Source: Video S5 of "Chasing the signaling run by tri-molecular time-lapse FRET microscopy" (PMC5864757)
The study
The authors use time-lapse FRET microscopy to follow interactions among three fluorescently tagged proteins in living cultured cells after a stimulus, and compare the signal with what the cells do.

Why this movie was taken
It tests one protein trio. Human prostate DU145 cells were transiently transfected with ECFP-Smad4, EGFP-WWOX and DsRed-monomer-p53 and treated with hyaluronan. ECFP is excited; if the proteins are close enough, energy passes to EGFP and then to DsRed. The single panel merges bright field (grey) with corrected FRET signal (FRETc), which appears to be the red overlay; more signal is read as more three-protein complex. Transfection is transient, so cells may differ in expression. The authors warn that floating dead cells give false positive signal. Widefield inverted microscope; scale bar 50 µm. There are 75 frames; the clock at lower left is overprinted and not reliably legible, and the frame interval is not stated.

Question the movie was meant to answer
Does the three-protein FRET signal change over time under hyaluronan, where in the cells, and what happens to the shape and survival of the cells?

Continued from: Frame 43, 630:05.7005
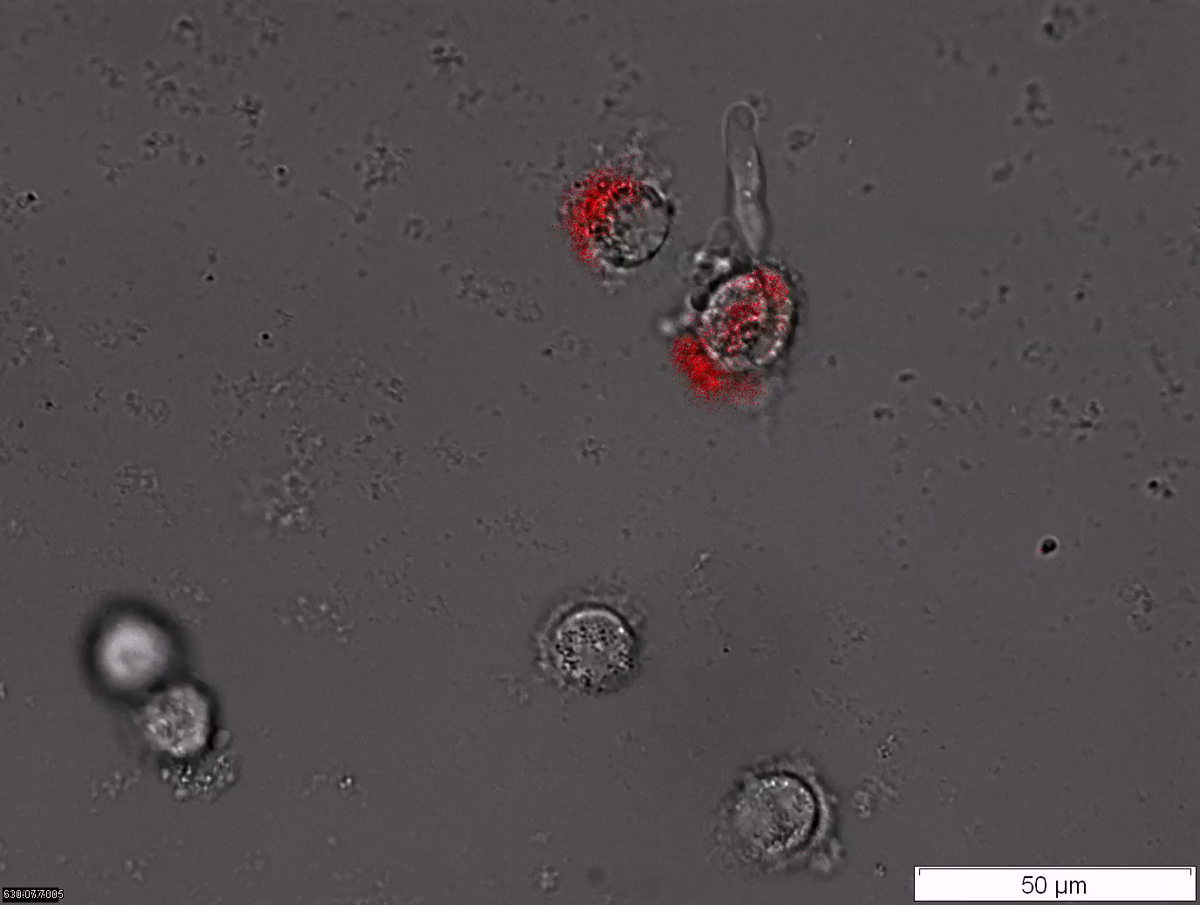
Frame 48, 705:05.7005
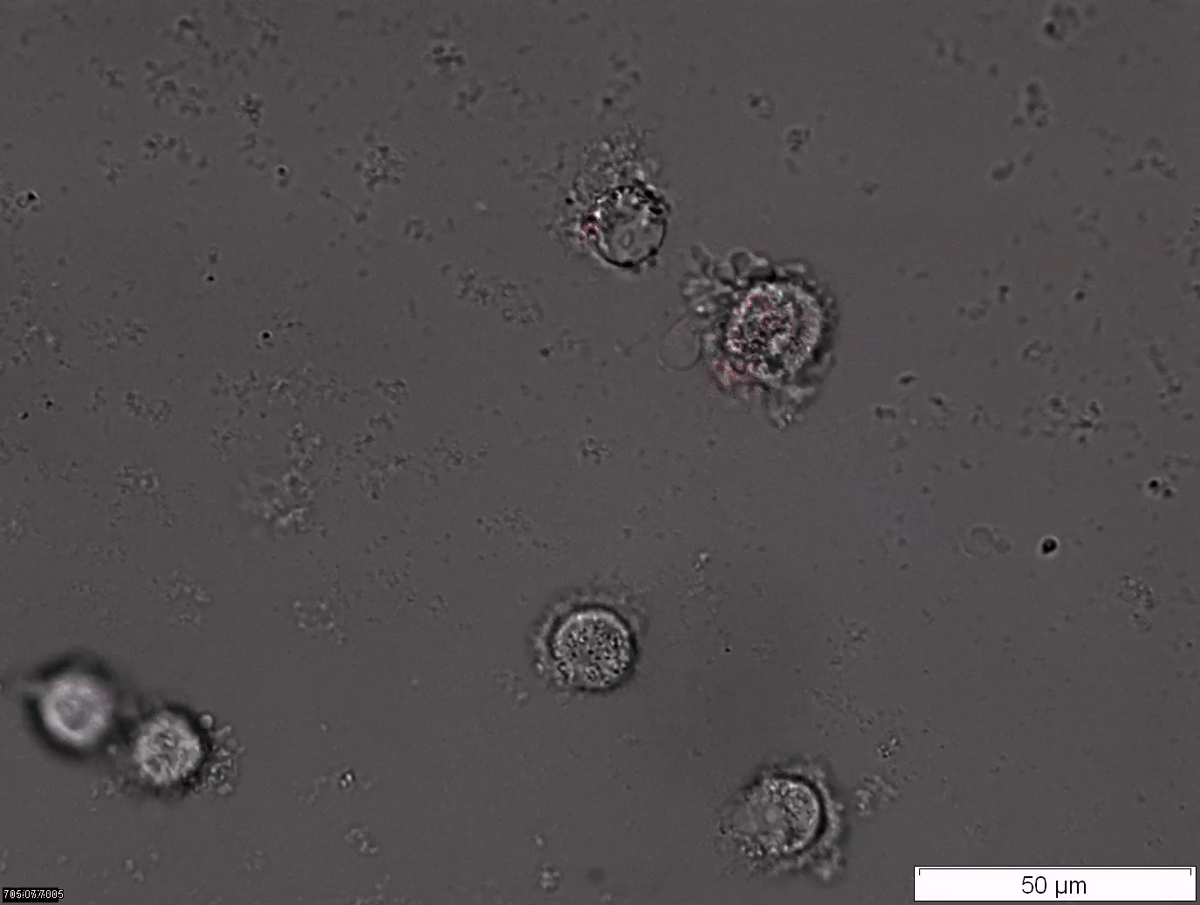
The two separated cells again show Smad4-WWOX-p53 signal rising and falling together, now without touching. FRETc stays strong at first, almost vanishes in both, returns strongly in both, then falls to traces. Contact cannot be coordinating this, and the smaller cell's granular fringe remains when its signal fades, so the signal-bearing region has not simply been shed. Such abrupt, shared swings make a detection or focus effect likely for much of the amplitude. My last notes probably read too much biology into single brightenings, and the present low is not proof that the complex has come apart.

The larger cell withdraws its long protrusion, makes small blebs, extends another in a new direction, then returns to a fringe of small blebs. This repeated expansion and retraction suggests a contractile, still energised cortex rather than completed death.

In the stacked pair, the upper cell settles closer to its partner's level and makes a small outer projection, probably a bleb. Neither shows FRETc, nor do the formerly tethered cells, which stay rounded.

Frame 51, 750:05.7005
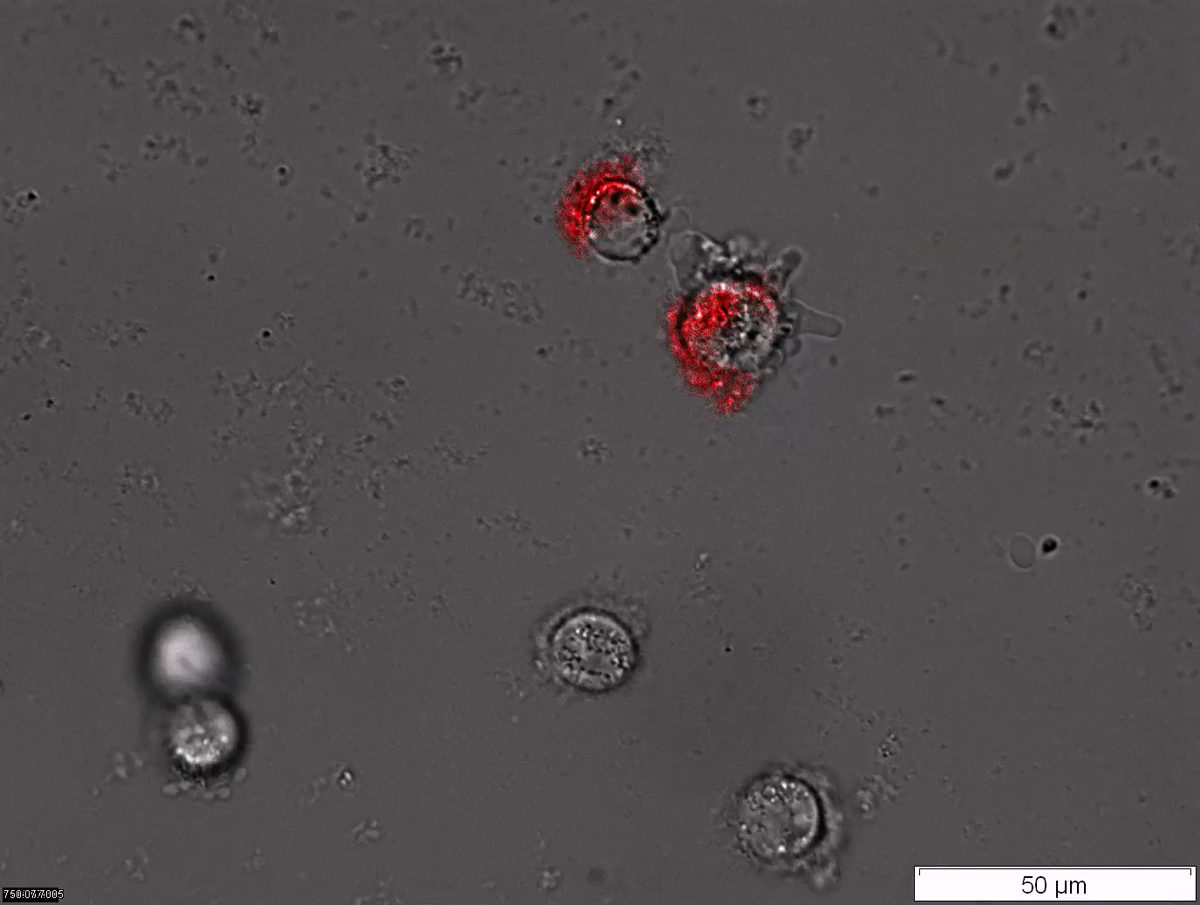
The two labelled cells regain strong Smad4-WWOX-p53 signal together, so the last low was not a permanent loss of the complex. FRETc climbs only modestly at first, then jumps in both cells, filling the smaller cell's outer fringe and the larger cell's flank and neighbouring body. The surrounding substrate and nearby rounded cells stay similarly sharp, so I gave a shared focus shift too much weight; a fluorescence-detection or correction change still fits the jump, as does synchronized binding.

The larger cell inflates a broad, granule-containing bleb toward its neighbour, replaces it with rounded lobes, then extends slender projections, one reaching close to the smaller cell. They lack evident FRETc, so the signal stays with the body and flank. Rapid bleb turnover still suggests an active, contractile cortex.

In the stacked pair, the upper cell loses its outer projection and swings back above its partner, so its settling was temporary. Both cells, and the rounded formerly tethered ones, remain FRETc-negative.

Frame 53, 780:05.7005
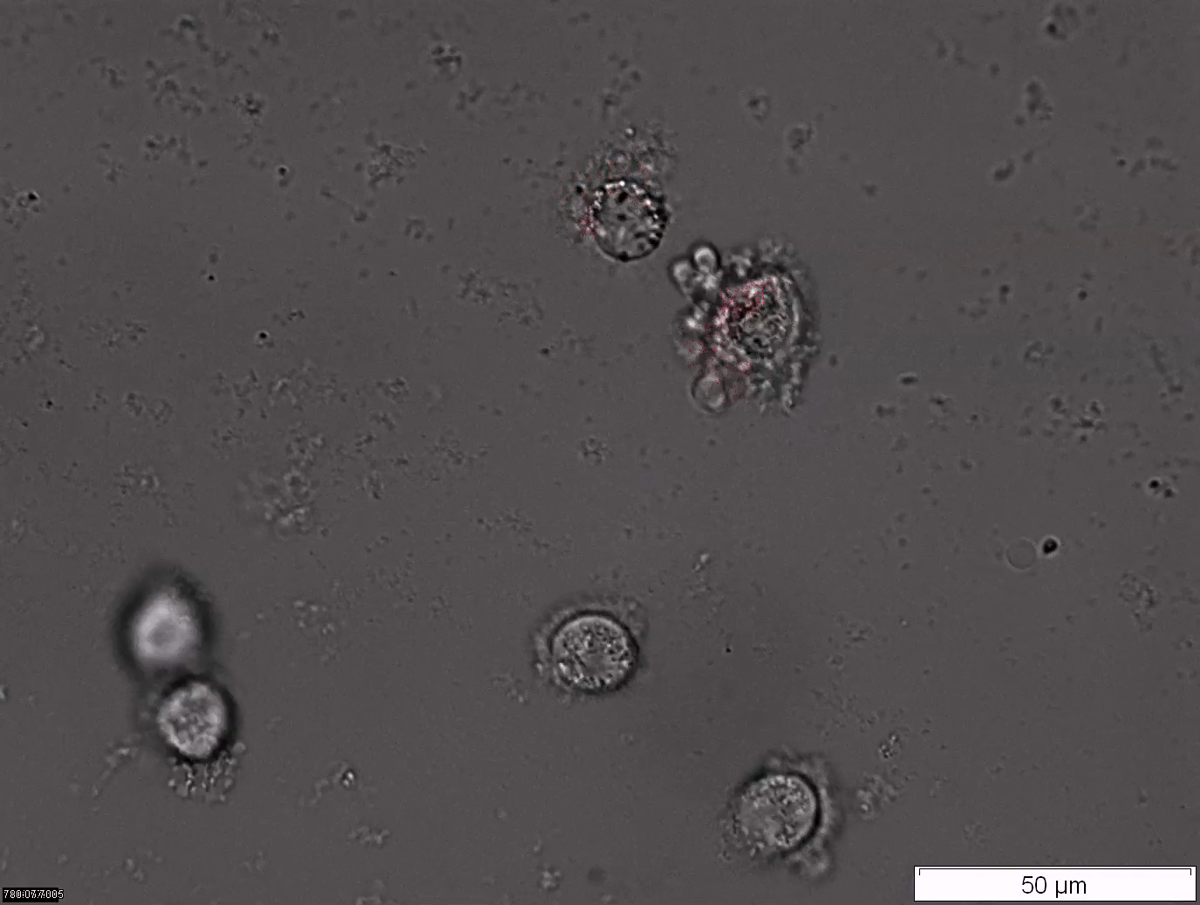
The two labelled cells again lose most detectable Smad4-WWOX-p53 signal, this time in steps: FRETc weakens in both, then leaves traces in the larger cell's body and inner flank and at the smaller cell's edge. Unlabelled cells and substrate stay sharp, so a whole-field focus shift is unlikely; complex separation or a shared fluorescence-detection or correction change would both fit. The smaller cell keeps its granular fringe and shows more dark, vacuole-like spots, perhaps a sign of stress.

The larger cell loses its slender projections, briefly raises a thick protrusion above focus, then bears rounded blebs around its margin, including over the flank. Its cortex still appears to be remodelling actively.

In the stacked pair, the upper cell swings over its partner and away again, while the lower cell rounds above beaded strands, probably retraction fibres still holding it. The "granular base" I described is therefore probably this cell's own underside and attachments. The pair and formerly tethered cells still lack FRETc.

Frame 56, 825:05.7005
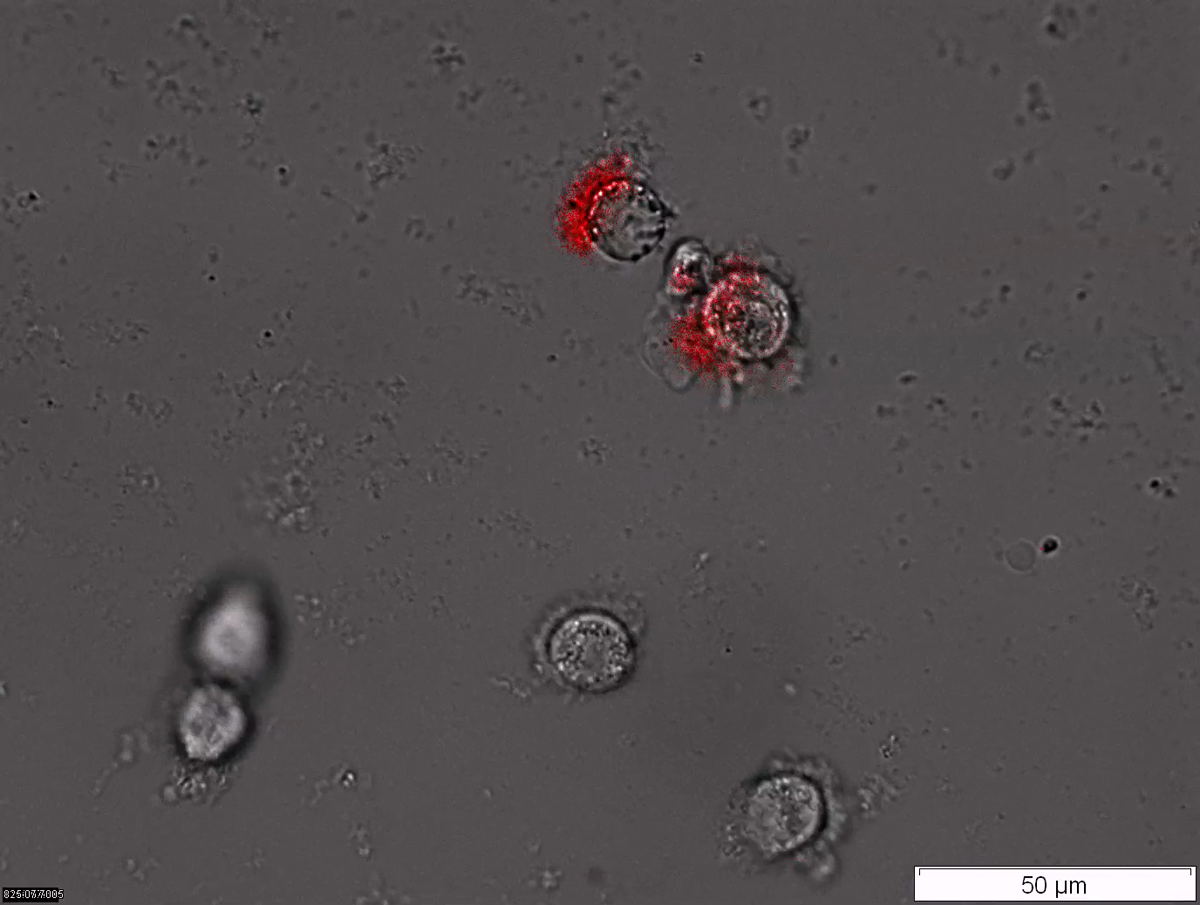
The two labelled cells regain strong Smad4-WWOX-p53 signal together in one step, dip at 810, when the smaller cell loses about half, and rebound by 825. FRETc fills the smaller cell's outer fringe and the larger cell's flank and body, the same places as before. The proteins therefore probably stayed there through the low, with detection, correction or reversible binding changing the readout.

The larger cell now carries FRETc inside a dense, rounded lobe facing its neighbour, so my suggestion that signal stays out of protrusions was too broad. Its large, pale blebs remain negative: one swells and disappears, and another faint one ends up beside the flank. Probably the dense lobe takes in signal-bearing cytoplasm, whereas pale blebs hold mostly dilute fluid. Between blebs the main body becomes rounder and smoother. In the smaller cell, the discrete dark spots give way to broader smooth patches, so they were not a steadily worsening vacuolation.

The stacked pair swings across its retraction-fibre-like strands, which still seem to anchor it. All the cells outside the labelled pair stay without evident FRETc.

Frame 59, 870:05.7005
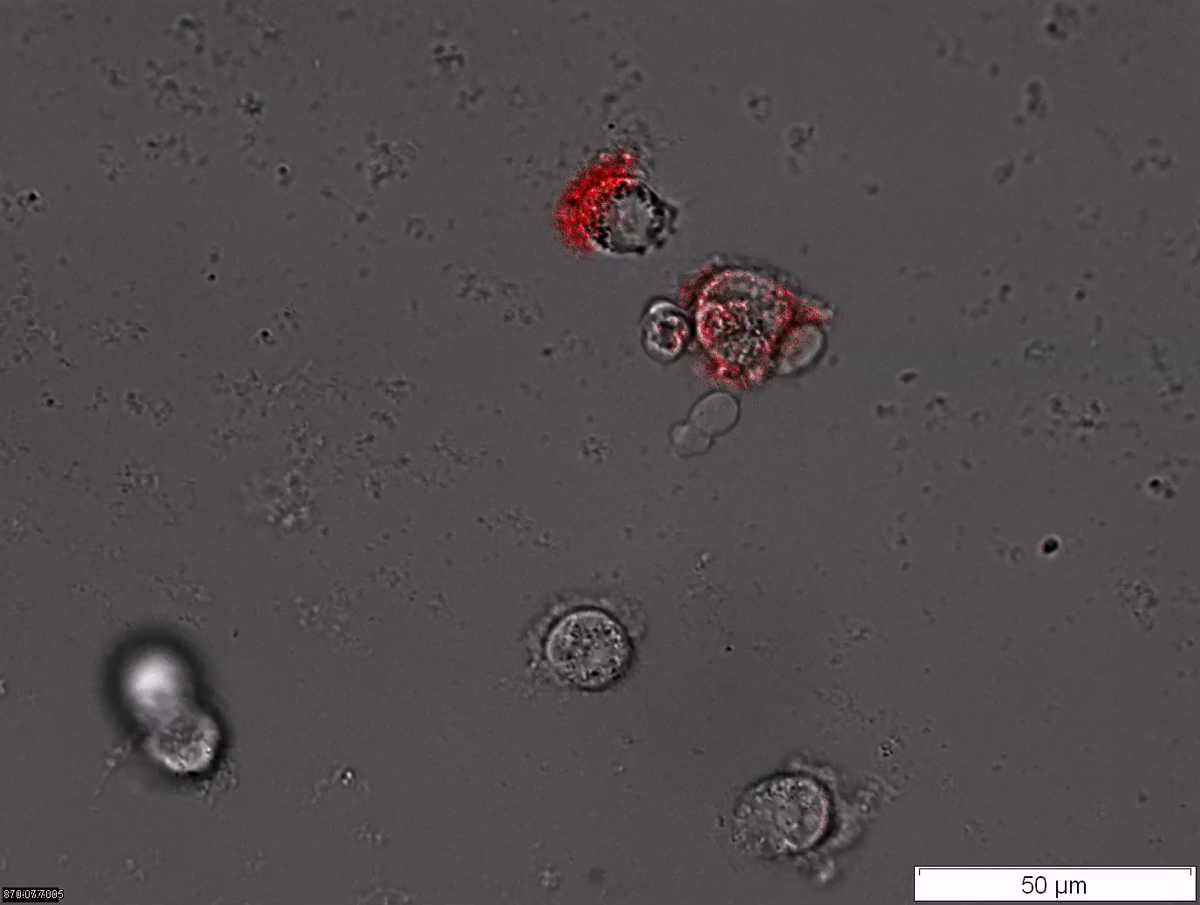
The larger labelled cell keeps its Smad4-WWOX-p53 signal but rearranges where it sits. FRETc thins in the old flank and appears along the opposite margin, ending as a speckled outline around the body with a small pointed extension. The dense lobe shifts around the margin in the same sense as the newer FRETc patch, so the cell is probably turning on a loosened attachment and carrying signal-bearing cytoplasm with it. Local assembly could add to this. The flank is therefore less likely to be a fixed lamella or a stuck fragment, as I once suggested.

Its dense lobe becomes rounder and more sharply separated, with some FRETc, while a pale two-lobed bleb lies just beyond the body, either shed or held by an unseen neck. Such budding could precede apoptotic fragmentation, but the main body stays intact.

The smaller cell holds strong FRETc in its fringe while its body becomes darker, with a beaded margin, suggesting further stress. The stacked pair pivots until its cells overlap, still tethered by strands, without evident FRETc.

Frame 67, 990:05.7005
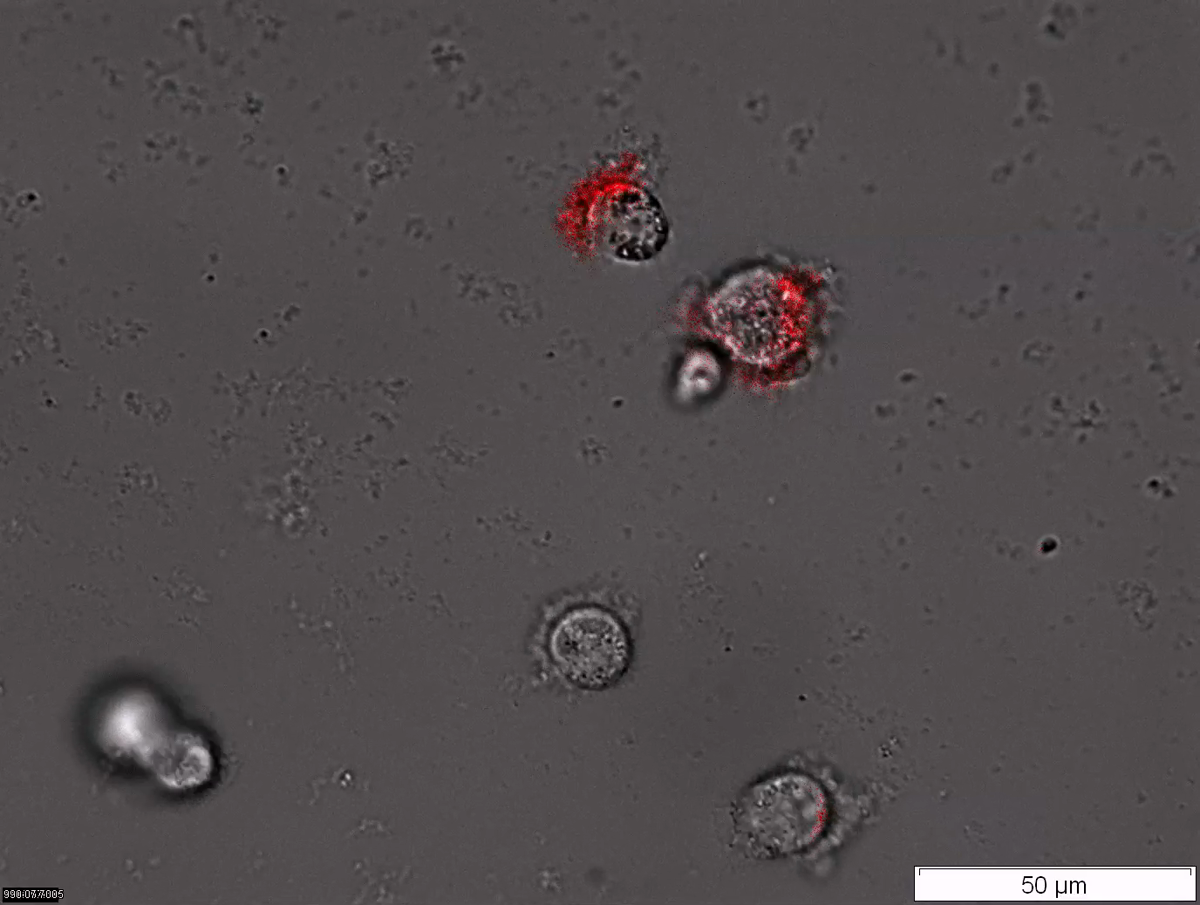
One formerly tethered, rounded cell now shows Smad4-WWOX-p53 signal as a thin crescent along one margin, barely detectable at first and then recurring, so I can no longer call all the cells outside the labelled pair FRETc-negative. Rising expression or peripheral complex assembly could explain it, as could bright-edge misregistration or a change in correction. The crescent stays faintly visible when the labelled pair dims, so that dimming is not a complete loss of detection.

The labelled pair loses most FRETc twice and recovers both times. The smaller cell's signal returns to the same fringe, while the larger cell's ends strongest opposite its dense lobe. That lobe rocks back and forth around the body without detaching, weakening my idea of steady turning and of fragmentation. Pale blebs and a granule-filled protrusion come and go, so the cortex still appears contractile.

The stacked pair keeps swivelling; its lower cell ends more compact, from shrinkage or tilting, without evident FRETc.

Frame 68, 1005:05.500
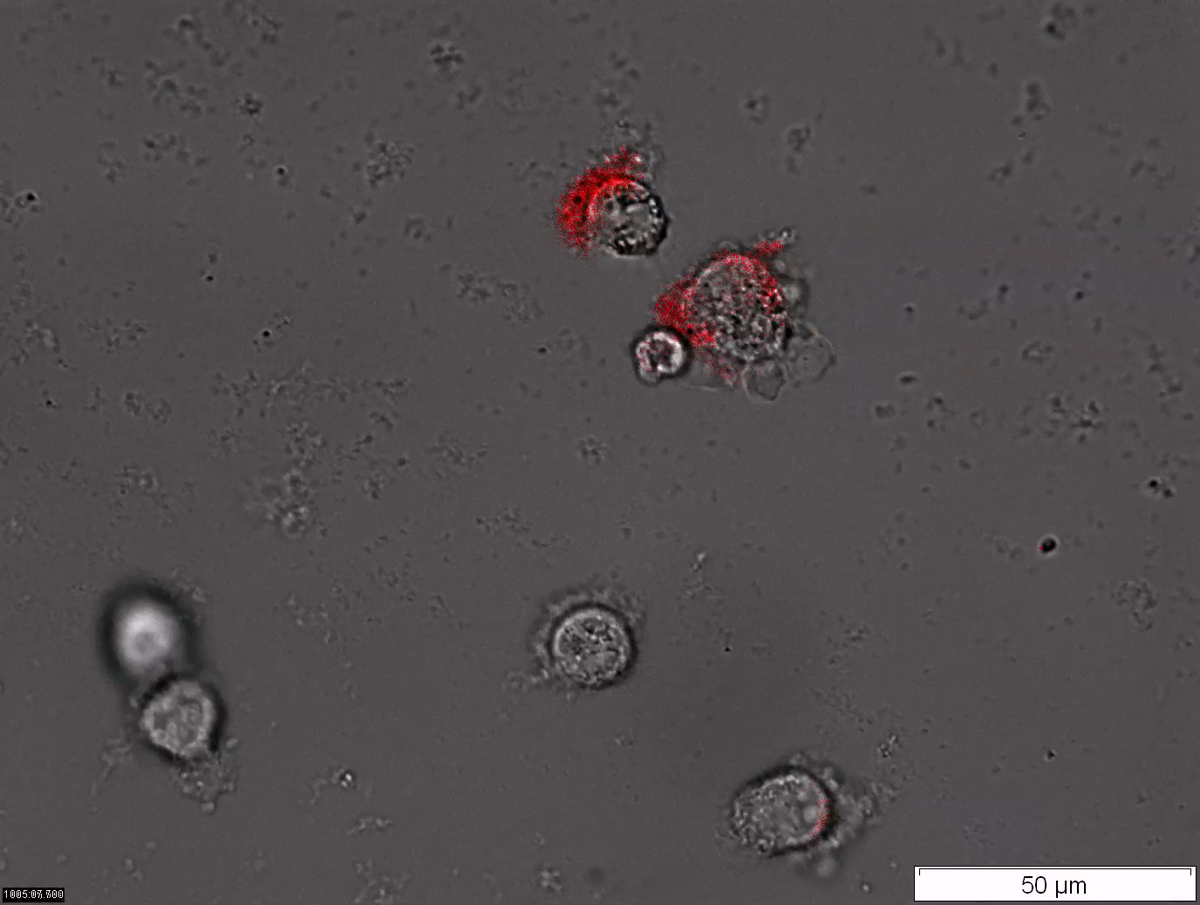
The larger labelled cell keeps its Smad4-WWOX-p53 signal, but the strongest part moves from the margin opposite the dense lobe to the margin beside it, with a speckled arc and a pointed extension around the body. The lobe itself moves only a little, so whole-cell turning cannot explain the change. More likely the body tilts over a peripheral layer of cytoplasm, hiding one part and exposing another, though local complex assembly is possible. Thin-walled, pale blebs without evident FRETc now crowd the side the signal left, so the cortex is still remodelling.

The smaller cell holds strong FRETc in its fringe while its dark body regains paler, smooth patches, so I should not have read that darkening as advancing stress.

In the stacked pair, the lower cell looks broad again above its granular attachments as its partner swings around it, favouring tilting over shrinkage for its earlier compactness. Both lack evident FRETc. The formerly tethered cell keeps its faint crescent in the same place, without spread into its interior.

